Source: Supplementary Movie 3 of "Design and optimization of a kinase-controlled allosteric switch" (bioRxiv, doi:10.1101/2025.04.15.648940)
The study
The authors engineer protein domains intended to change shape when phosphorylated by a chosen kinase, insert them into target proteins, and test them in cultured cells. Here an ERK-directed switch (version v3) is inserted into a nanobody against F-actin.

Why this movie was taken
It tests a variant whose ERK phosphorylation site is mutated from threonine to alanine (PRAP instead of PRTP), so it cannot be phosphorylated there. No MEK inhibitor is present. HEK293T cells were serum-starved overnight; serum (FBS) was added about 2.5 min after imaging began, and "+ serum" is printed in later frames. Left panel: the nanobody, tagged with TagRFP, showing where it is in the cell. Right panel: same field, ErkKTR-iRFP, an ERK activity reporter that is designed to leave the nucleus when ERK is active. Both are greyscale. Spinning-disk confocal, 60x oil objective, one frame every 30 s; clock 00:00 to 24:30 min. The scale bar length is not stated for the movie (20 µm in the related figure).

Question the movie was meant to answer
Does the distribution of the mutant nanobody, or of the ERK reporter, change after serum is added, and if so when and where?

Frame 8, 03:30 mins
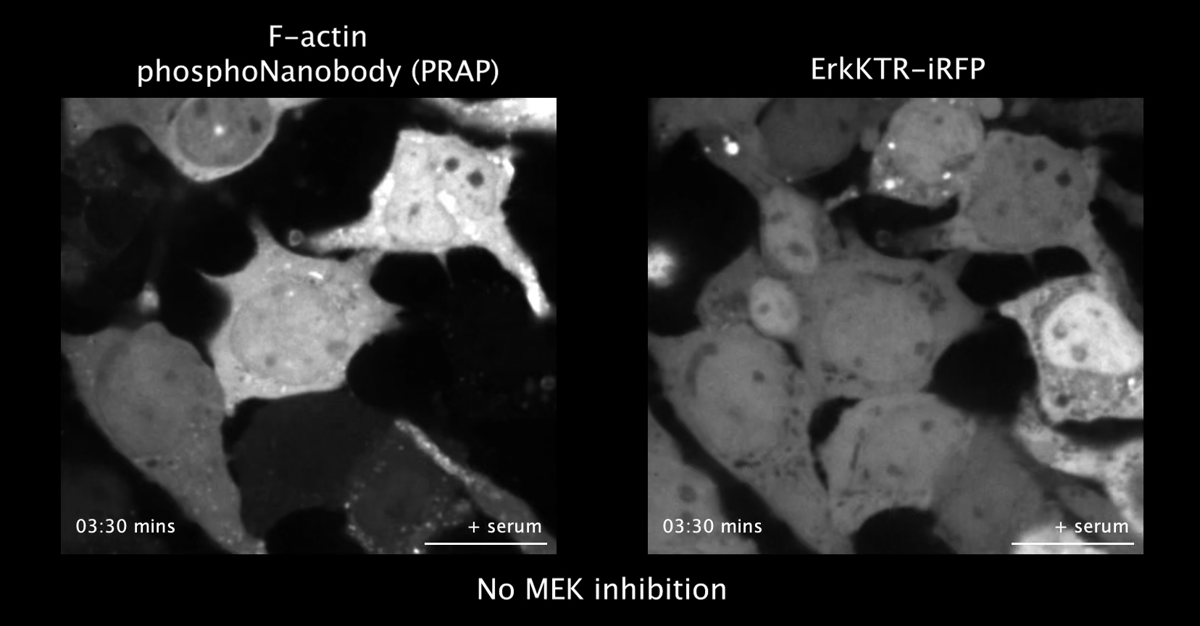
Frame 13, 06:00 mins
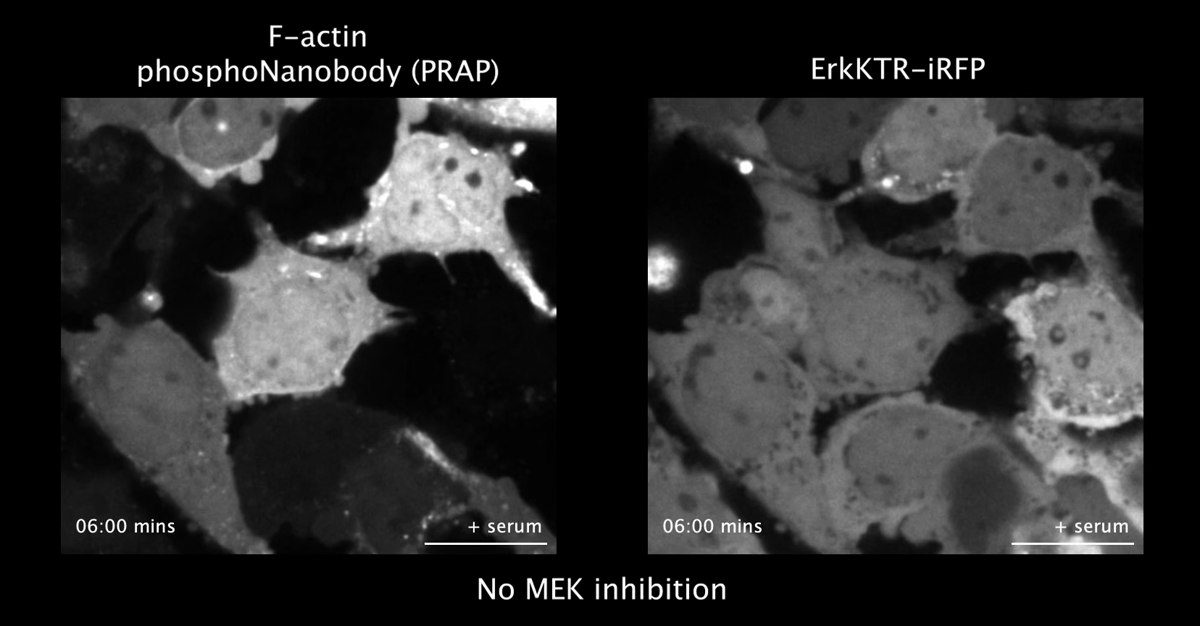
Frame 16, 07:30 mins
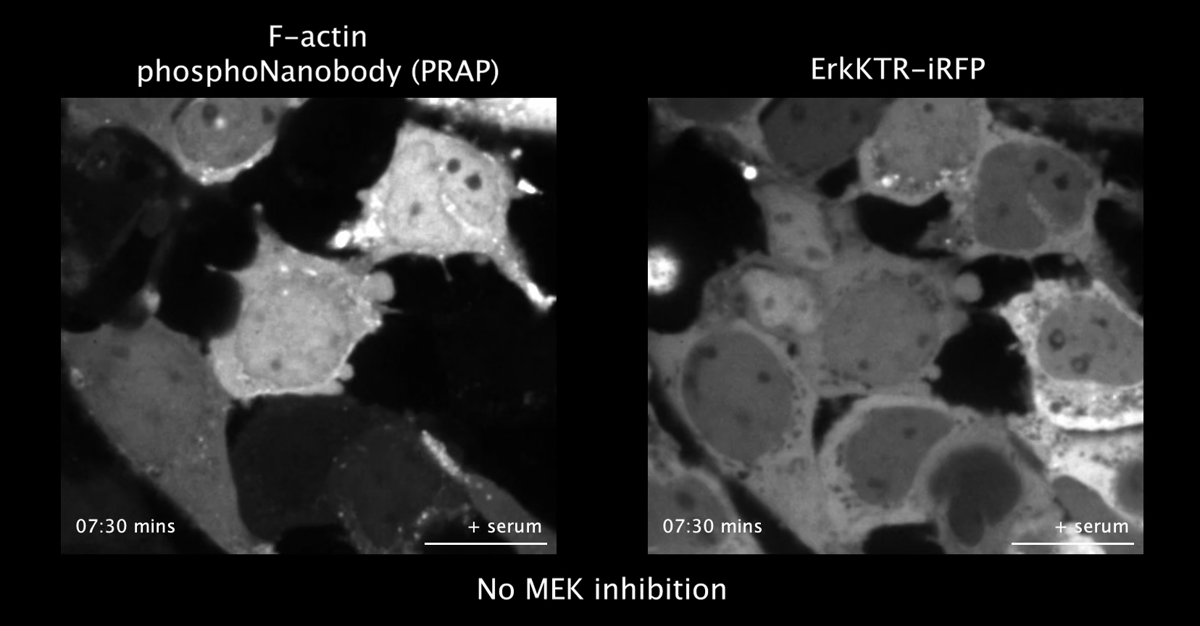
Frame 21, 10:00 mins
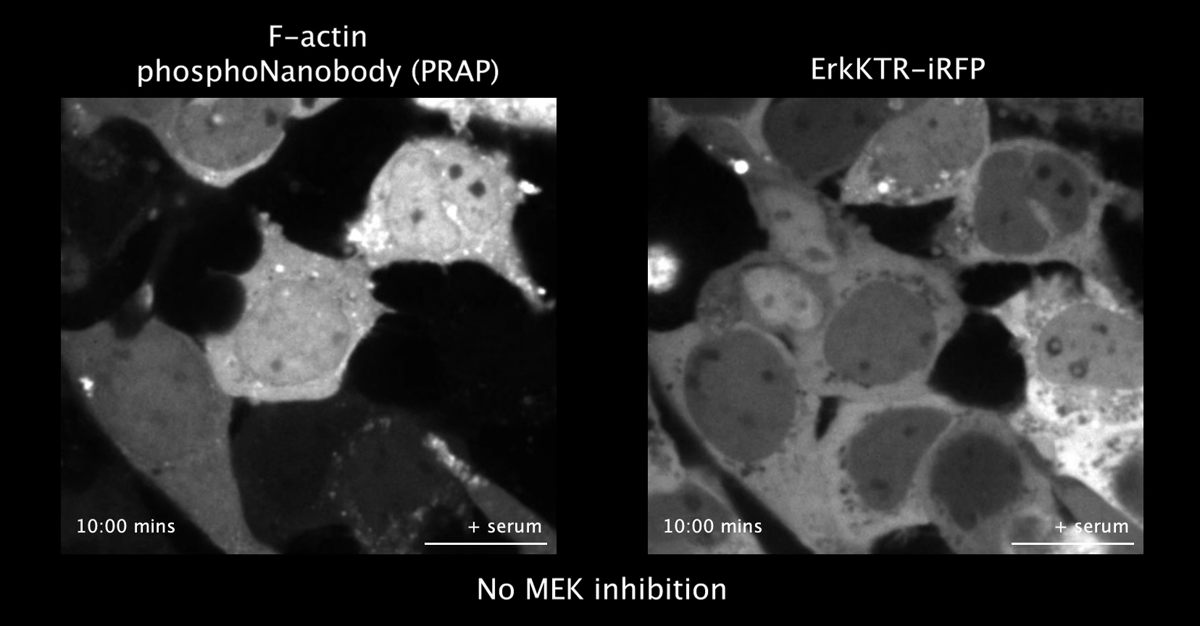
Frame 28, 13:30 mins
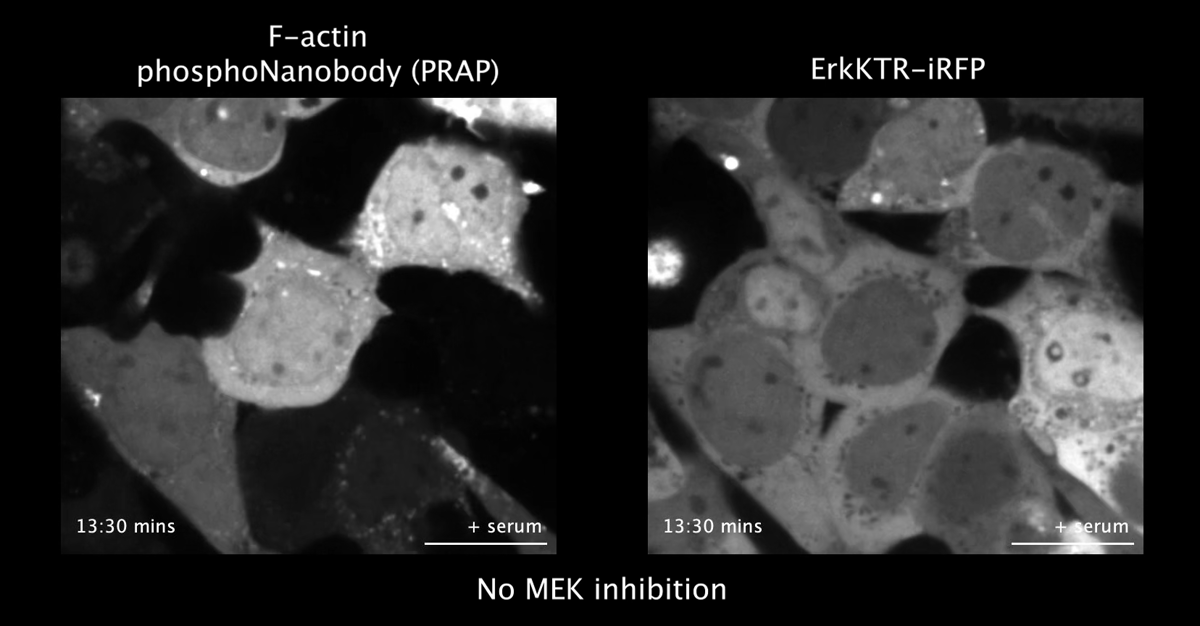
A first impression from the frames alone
Mutant nanobody briefly marks the bleb base and contracting margin. Seen: as the large bleb is withdrawn (08:00-09:00), a compact nanobody spot stays at its base. Small spots line the lower right margin for about 1.5 min, with no matching ErkKTR spots. Known: retracting blebs reassemble actin and myosin. Inference: PRAP may keep weak F-actin affinity that shows only where actin is densest, so the unphosphorylatable switch might be leaky instead of fully off. Membrane folds or aggregates could look the same.

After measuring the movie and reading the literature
Switched-off actin nanobody lingers in a collapsing bleb
In one cell, as a surface blister was pulled back in, a nanobody meant to be locked off stayed concentrated in the remnant while a second protein in the same cell did not, which may mean that it still binds dense actin weakly, although actin itself was not imaged.

No actin label, TagRFP-only control or actin drug is present in this dataset, so the proposed cause cannot be tested here. What can be tested is whether the nanobody behaves differently from ErkKTR in the same cell as a bleb retracts.

In one bleb it clearly does. After serum, HEK293T cells contract and bleb for some minutes. With the panels registered, the large bleb of the central cell first holds slightly less nanobody than ErkKTR (ratio 0.84, cytosol = 1). As it collapses, its remnant becomes a compact spot with nanobody at least 1.67 times cytosol and ErkKTR 0.70, a ratio of about 2.4 at frame 20, and it fades almost in place to 1.1 by frame 23. Thickness alone should raise both. The total nanobody in the bleb falls, so this is retention, not recruitment. Margin maxima number 3-4 at frames 17-21 against 0-2 before, but ErkKTR is near 1 there and some maxima precede the retraction.

The event is not general in what I measured. Of six blebs with an unphosphorylated nanobody (four in Movie 3, two in Movie S2), one passes a ratio of 2 clearly. Two more in Movie 3 show a weaker nanobody maximum, one shows none; in Movie S2 one shows none and one is ambiguous, since its spot is visible before retraction. In the second Movie 3 cell the ratio was as high before the bleb. The phosphorylatable nanobody in Movie S1 gives the same sequence more strongly in its one measured bleb (ratio up to 4.3), which makes actin a reasonable target, since retracting blebs rebuild a cortex (PMC7817837). In one cell of Movie S4, mutant plus MEK inhibitor, the edge ratio rises from 0.85 to about 1.2 with a thin nanobody line, but the rise starts at serum addition and a focus shift was not excluded.

Weak residual actin binding is the leading explanation at about 55%; trapped aggregates, about 30%, fit several spots equally well.

The paper says relocalization was not observed for the mutant and reports residual activity for v2, less for v3. Its v3 mutant line scan in Fig. S10 is flat. Mean cytosolic intensity (Fig. 6J) would miss spots this small. The finding is a possible small case of a known problem, a leaky off-state. Imaging PRAP beside Lifeact and TagRFP alone during blebbing would decide it.

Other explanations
1. Aggregates or vesicles carrying nanobody or TagRFP, caught in the retracting bleb (about 30%). For: puncta in every movie, before serum too; the S2 base spot is visible while the bleb is still full; isolated margin maxima occur without blebs. Against: the main S3 spot forms during collapse and fades in place. Fits several margin spots as well as actin does.

2. Fold, thickness, focus or different blur of the two colours (about 10%). For: edge ratios are offset from 1 and change at serum addition in S3 and S4. Against: K drops at the main spot; the full bleb, equally thick for both, gives 0.84.

3. Binding gained through another serum input or phosphosite rather than constant weak affinity (about 5%). The threonine is mutated; nothing here tests this.

4. ErkKTR exclusion: partly true (K 0.70-0.80), but N itself rises to >= 1.67.

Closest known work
Nearest: the source preprint (opened). Same: residual activity of the non-phosphorylatable nanobody, for v2. Left as new: a local, brief nanobody enrichment in one v3 PRAP bleb remnant, with its cause untested.

PMC7426870 (opened, actin passages): parent light-switched actin nanobody, cortical to diffuse when off; sister mCherry nanobodies keep affinity in the weak state (about 4-7-fold change). Off-state actin affinity is not given in the passages read.

PMC7817837 (opened, passages): retracting blebs have high, expanding blebs low Lifeact signal. Same timing; different cells and probe.

PMC4632591 (opened, passages): model in which the bleb cortex reforms and retracts over 1-2 min. Timing matches.

PMC3443220, PMC3179504 (search result only): agonist-induced blebbing in HEK293 and U373 cells.

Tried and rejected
Panel offset of 629 px: misaligned, replaced by 587 px. S3 edge-band N/K after f15: confounded by ErkKTR leaving the nucleus (K rim 0.85 to 1.47). Spot counts after f36: mask leaks into the upper-right cell. S3 second-cell N/K: not used as proof, because the box held 1.73-1.89 before the bleb. S2 bleb 2 box peaks at f13-15: at the lower box edge, unusable; the later base spot may be an older punctum. S4 hot-pixel count: non-zero before serum. S4 focus: not tested.

